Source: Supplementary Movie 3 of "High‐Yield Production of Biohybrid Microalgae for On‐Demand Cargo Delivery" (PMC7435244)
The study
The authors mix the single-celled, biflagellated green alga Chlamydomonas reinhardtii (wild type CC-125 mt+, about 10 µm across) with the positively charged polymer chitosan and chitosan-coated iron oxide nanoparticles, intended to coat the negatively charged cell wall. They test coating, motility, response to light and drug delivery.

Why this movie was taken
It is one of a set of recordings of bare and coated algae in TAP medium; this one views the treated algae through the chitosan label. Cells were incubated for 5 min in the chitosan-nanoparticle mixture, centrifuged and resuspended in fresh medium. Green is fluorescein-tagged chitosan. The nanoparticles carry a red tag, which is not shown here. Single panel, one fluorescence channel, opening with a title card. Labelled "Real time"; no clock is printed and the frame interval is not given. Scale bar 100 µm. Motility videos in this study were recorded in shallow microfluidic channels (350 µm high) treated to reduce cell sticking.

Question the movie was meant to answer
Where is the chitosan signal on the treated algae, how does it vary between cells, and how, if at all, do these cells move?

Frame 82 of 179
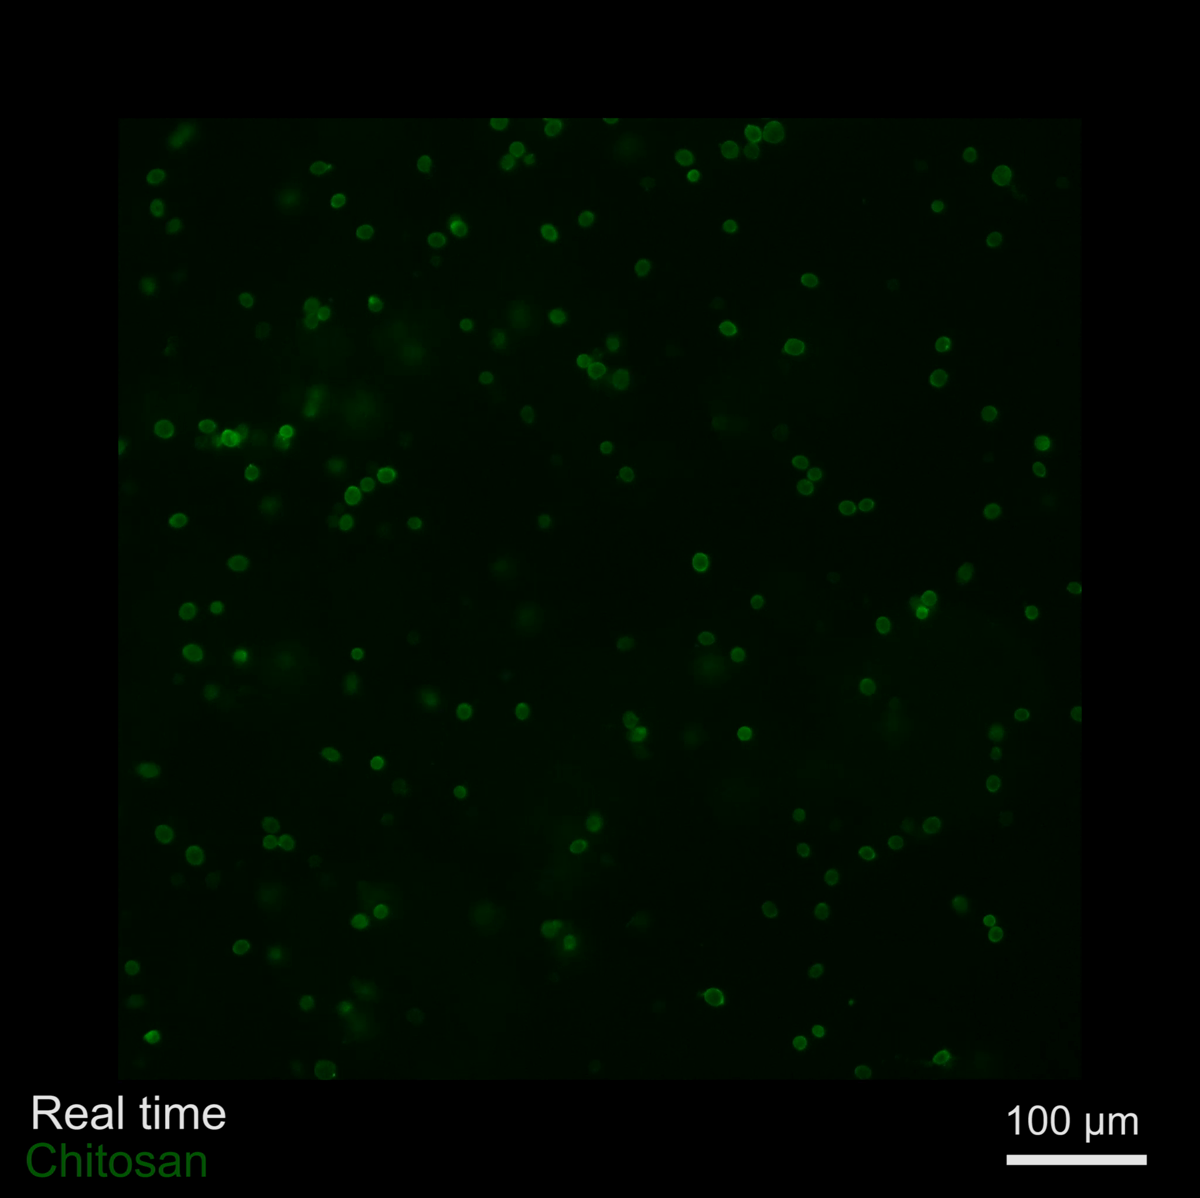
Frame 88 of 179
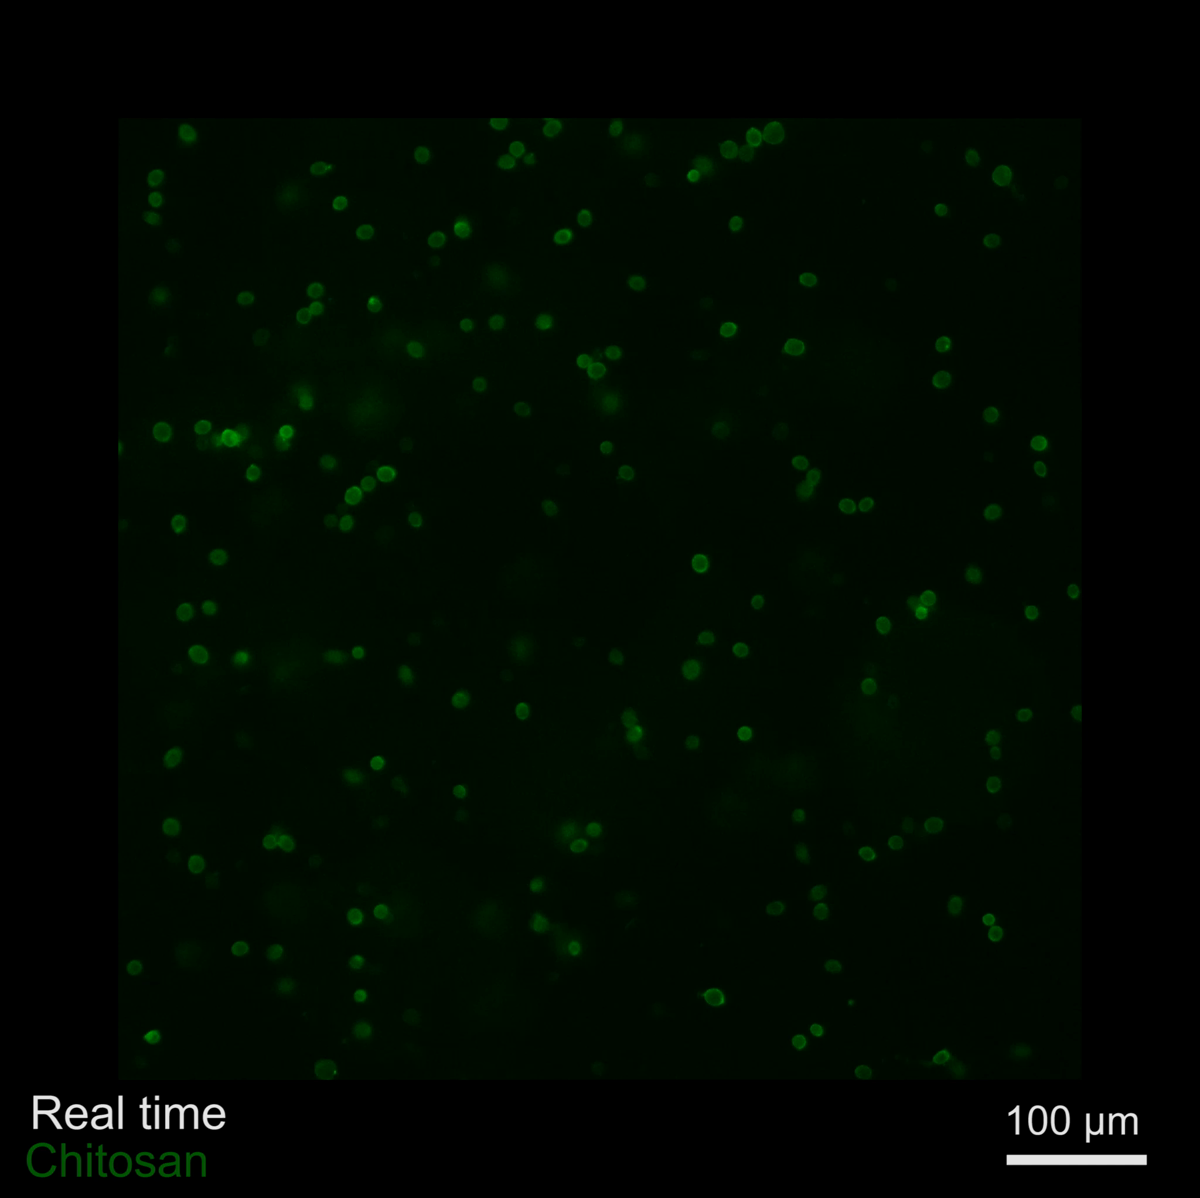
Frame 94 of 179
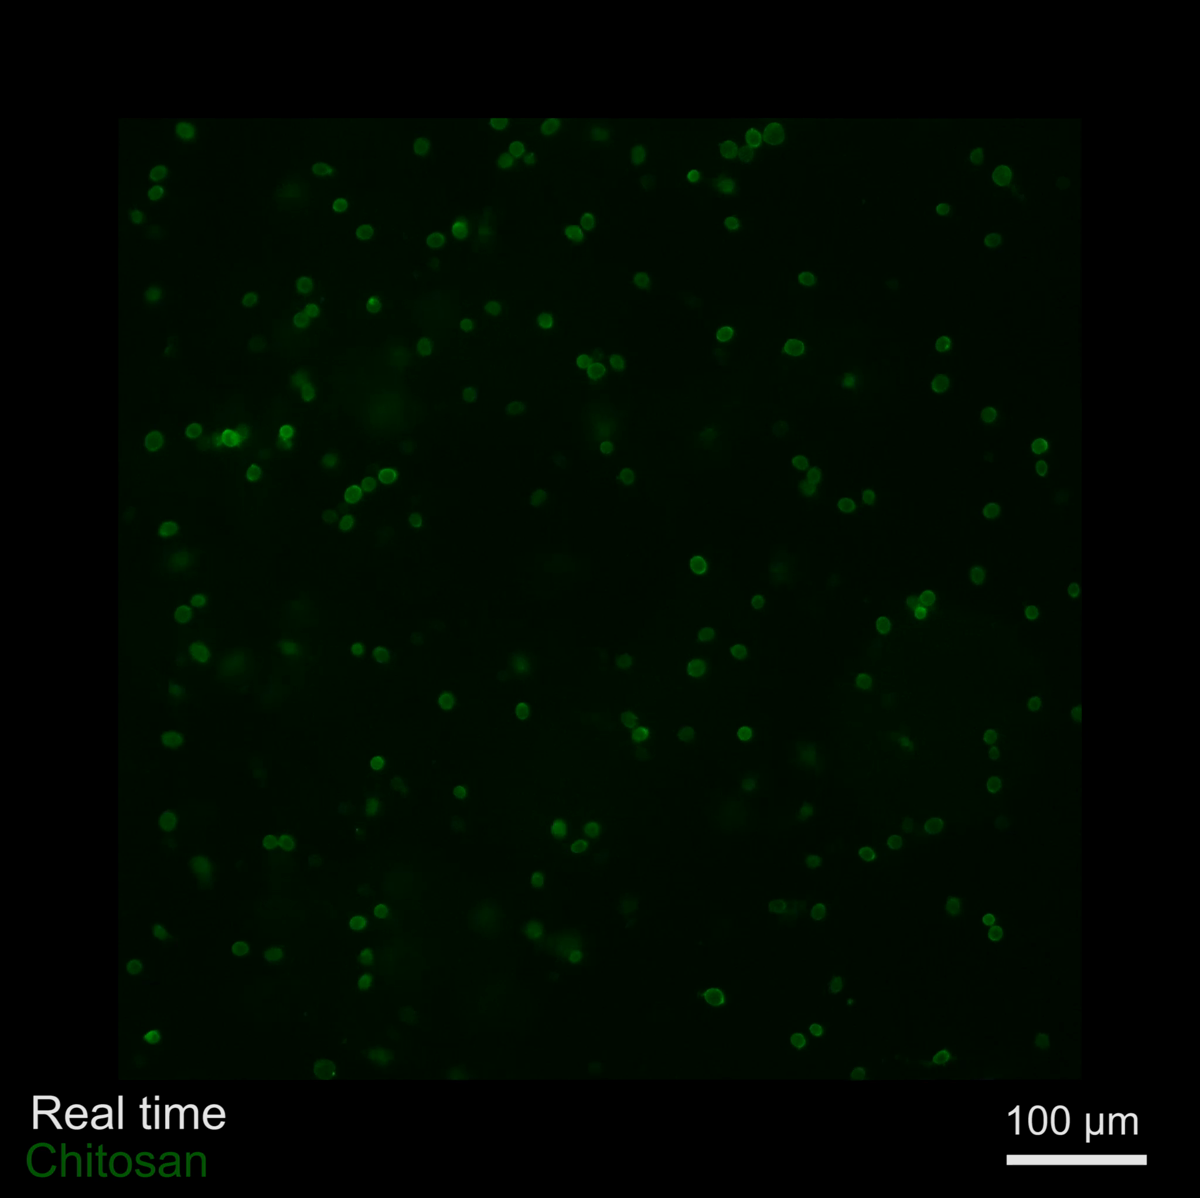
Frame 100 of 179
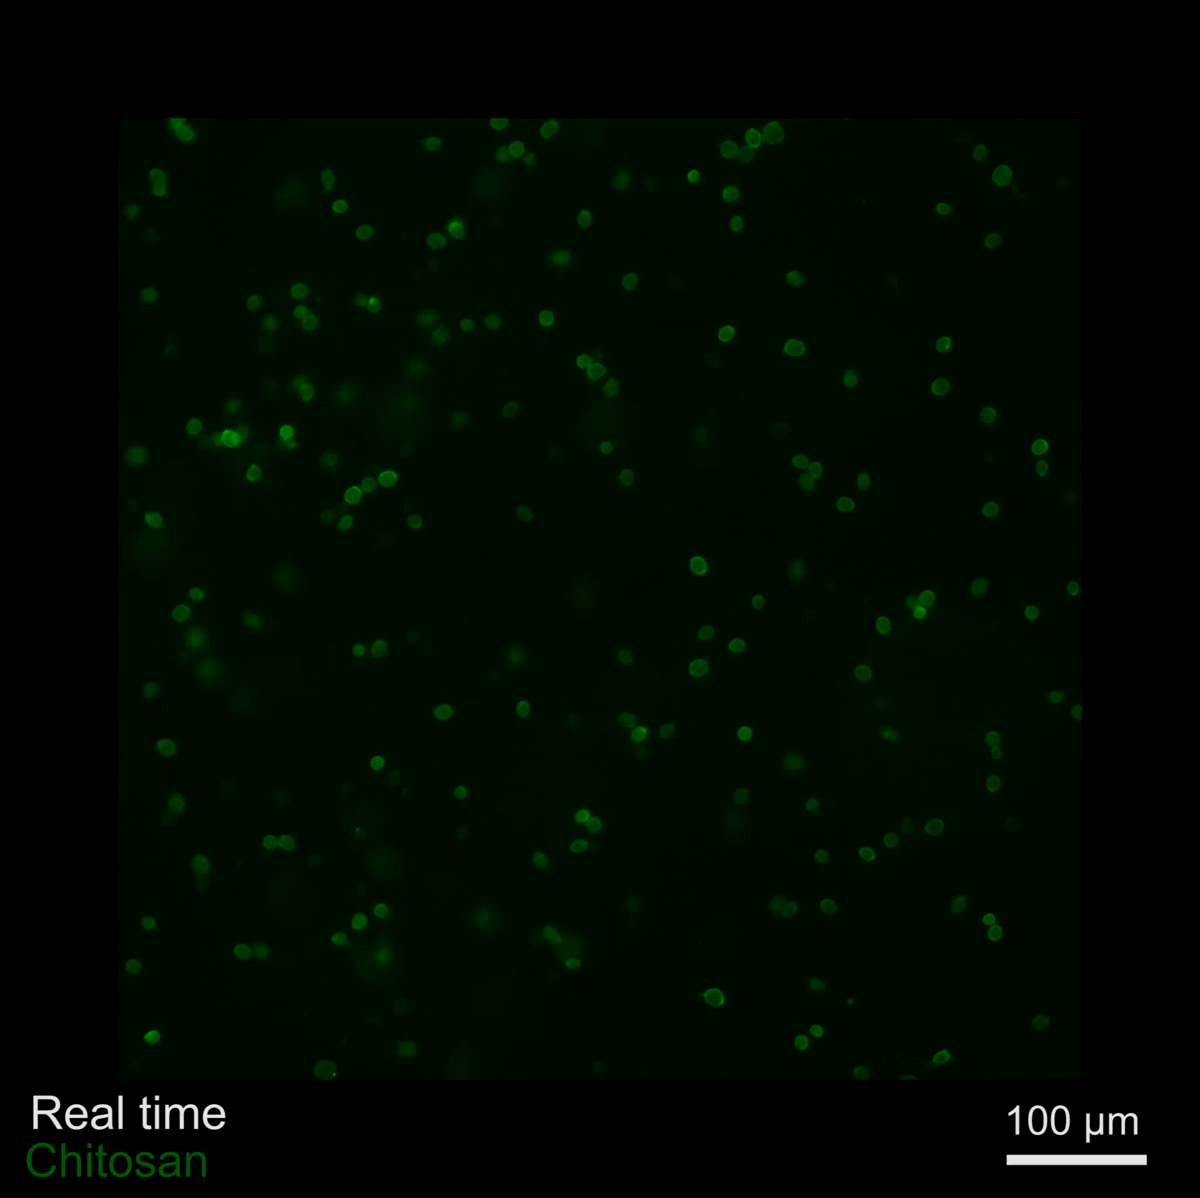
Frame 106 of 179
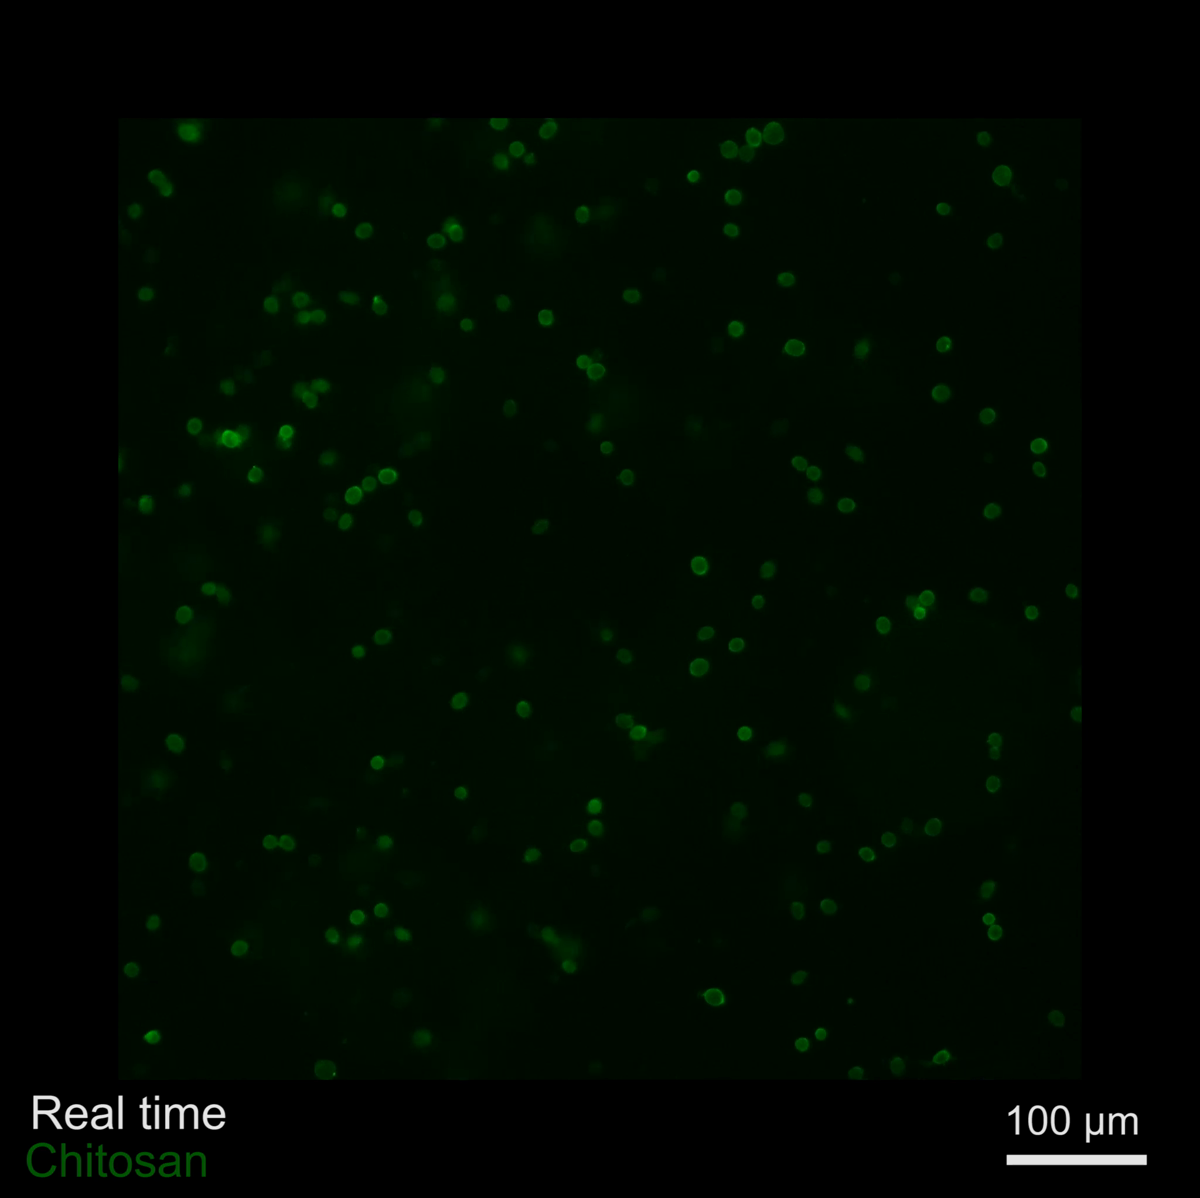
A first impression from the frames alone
A circling coated cell reverses its direction of circling around frame 138-143 and then goes more slowly. Seen: from about frame 82 to 133 this cell makes roughly two counterclockwise laps as viewed (bottom, right, top, left), about 25 frames per lap, radius about 10 µm. It then hesitates on the right side of the loop at about frames 138-143. Afterwards it goes the other way (right, bottom, left, upper left) and covers only about half a lap by frame 179. The return arc has a similar radius and place. The notes record the loop but not the reversal. A fixed defect, such as one missing flagellum or a fixed wall effect, would not readily change sense. Inference: the balance between the two flagella may have switched, the cell may have swum backward along its own arc, or it may have flipped relative to a nearby surface. Established: Chlamydomonas swims backward more slowly during a photoshock, and blue light, which excites fluorescein, also stimulates its photoreceptors. A light response is therefore possible but unproven, especially as neighbours did not visibly reverse together.

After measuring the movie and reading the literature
A circling alga turns back around one spot
One coated swimming alga made almost two fast turns around a spot, stopped, and swung back around nearly the same spot more slowly; one uncoated alga filmed without fluorescence did something similar, and what causes the turn-back is not visible.

The reversal is real in this one cell. A coated alga drifts into focus near frames 71-80 and then makes almost two counterclockwise laps of a ring about 19 µm across. It hesitates at frames 139-142, then returns clockwise for about half a lap. All 38 of 38 angular steps before the pause are positive and all 24 of 24 after it negative. The return has about a third of the angular rate and keeps slowing. Image-by-image crops show one cell throughout; duplicated frames, drift and cell exchange do not explain it.

The cause is unseen: no flagellum, tether or roll is resolved, and the test that would decide, fast imaging of the flagella, cannot be made here. Two measurements narrow it. The ring is nearly the same both ways, with radii of 10.4, 9.2 and 9.6 µm and a centre shift of 3.2 µm at the reversal, where a free swimmer changing hand should begin a new circle elsewhere. And the body moves obliquely, its axis 45 degrees inward of the heading before and 63 degrees inward on the other hand after, while the same end stays inward. Simple backing-up would have kept the first angle. I infer a cell pivoting about a loose attachment whose sideways push changes hand. Elastic unwinding or a free turn near the wall remain possible.

An automatic screen flagged 82 loop tracks in five movies. A turn-back about nearly one centre held up by eye in two: this cell and one bare cell in brightfield, which also keeps its side inward. In that cell another alga crosses earlier, the return ring is larger on the full fit, and the return is not clearly slower. Two partial switches in this movie, near frames 107 and 116, do not share the signature: one swims along its axis, halves its radius and does not slow. So the pivot reading covers at most two cells. The bare cell shows that coating and blue excitation are not always needed, and the scattered times argue against a shared light step, but an individual light response in this cell is not excluded. The first reader's flagellar-balance and flip ideas survive untested; plain backward swimming is less likely.

The paper's text and Figure 2 report speeds and undirected tracks, with no circling or reversal. The nearest paper opened shows that spontaneous rolling reverses circling and tethered spinning in mouse sperm; one-flagellum Chlamydomonas orbit, mostly counterclockwise. What is left as new is an apparent case in wild-type Chlamydomonas, of modest interest.

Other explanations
1. Recoil of a wound-up tether after two turns (about 15%). For: slower, slowing return. Against: speed is not a smooth decay (about 1.0 at 157, 1.3 at 167, 0.6 at 173-179).
2. Free swimming near a wall with a sharp turn and a change of hand (about 20%). For: no tether seen; partial case n171 looks like this. Against: retained centre in this cell.
3. Backward swimming along its own arc, as in photoshock (about 10%). For: retraced, slower. Against: backing up should keep the axis at +45 deg; it is -63 deg. A re-tilt during the pause could rescue it.
4. Individual response to blue excitation (under 10% as the cause here; compatible with the mechanisms above). Against a shared step: switches near frames 107, 116 and 140, and median speed of 125 moving tracks flat across 140 (1.82 to 1.78). One bare brightfield cell reversed without it, which shows it is not always needed but does not exclude it in this cell.
5. Coating or particles on one flagellum (under 10%): same bare-cell argument, n = 1.
6. Cell swap, splice or drift (under 2%): checks.
The percentages are rough judgements and rivals 4 and 5 overlap with the others.

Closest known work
Nearest opened: PMC4354980 (passages), mouse sperm: spontaneous rolling about the long axis reverses circling of free sperm and spinning of tethered sperm (example CW to CCW at 2.78 s), with no stimulus. Same: spinning about a fixed site that reverses by itself. Different: sperm; flagellum and roll seen directly. What is left as new: an apparent example in Chlamydomonas, with cause unseen.
PMC12053360 (passages): uni1 one-flagellum Chlamydomonas; 44 of 46 live cells rotate CCW, 2 CW. Same: circling by one-sided propulsion. Different: mutant; passages read describe no reversal.
PMC9695637 (passages): wild-type cells sheared to one flagellum orbit, later stop. No reversal in the passages read.
Abstracts only: PMC7616080, PMC3973360 (cis/trans difference, gait switching), PMC7617974 (cells roll at 1-2 Hz), PMC3679542 and PMC7759384 (flagella adhere to surfaces).

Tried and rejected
A first suspect at (356,684) was a near-stationary cell, not the circler. Reversal flags rejected by eye: Movie 4 n27 (multi-spot clump), Movie 5 n65 (arriving cell, then steady clockwise), Movie 1 n11 (out of focus, neighbours crossing). No bias in circling sense: 11 CCW/12 CW here, 21/15 in bare Movie 1 (unverified tracks). General slower return: rejected, since n171 does not slow and the bare cell barely does. Same oblique mirror-image axis in all switching cells: rejected by n171. Axis in frames 73-89 and 131-134 is unreliable. A rigid pivot fit was not run. Whether reversal rates differ with coating or light was not tested; counts are too small.

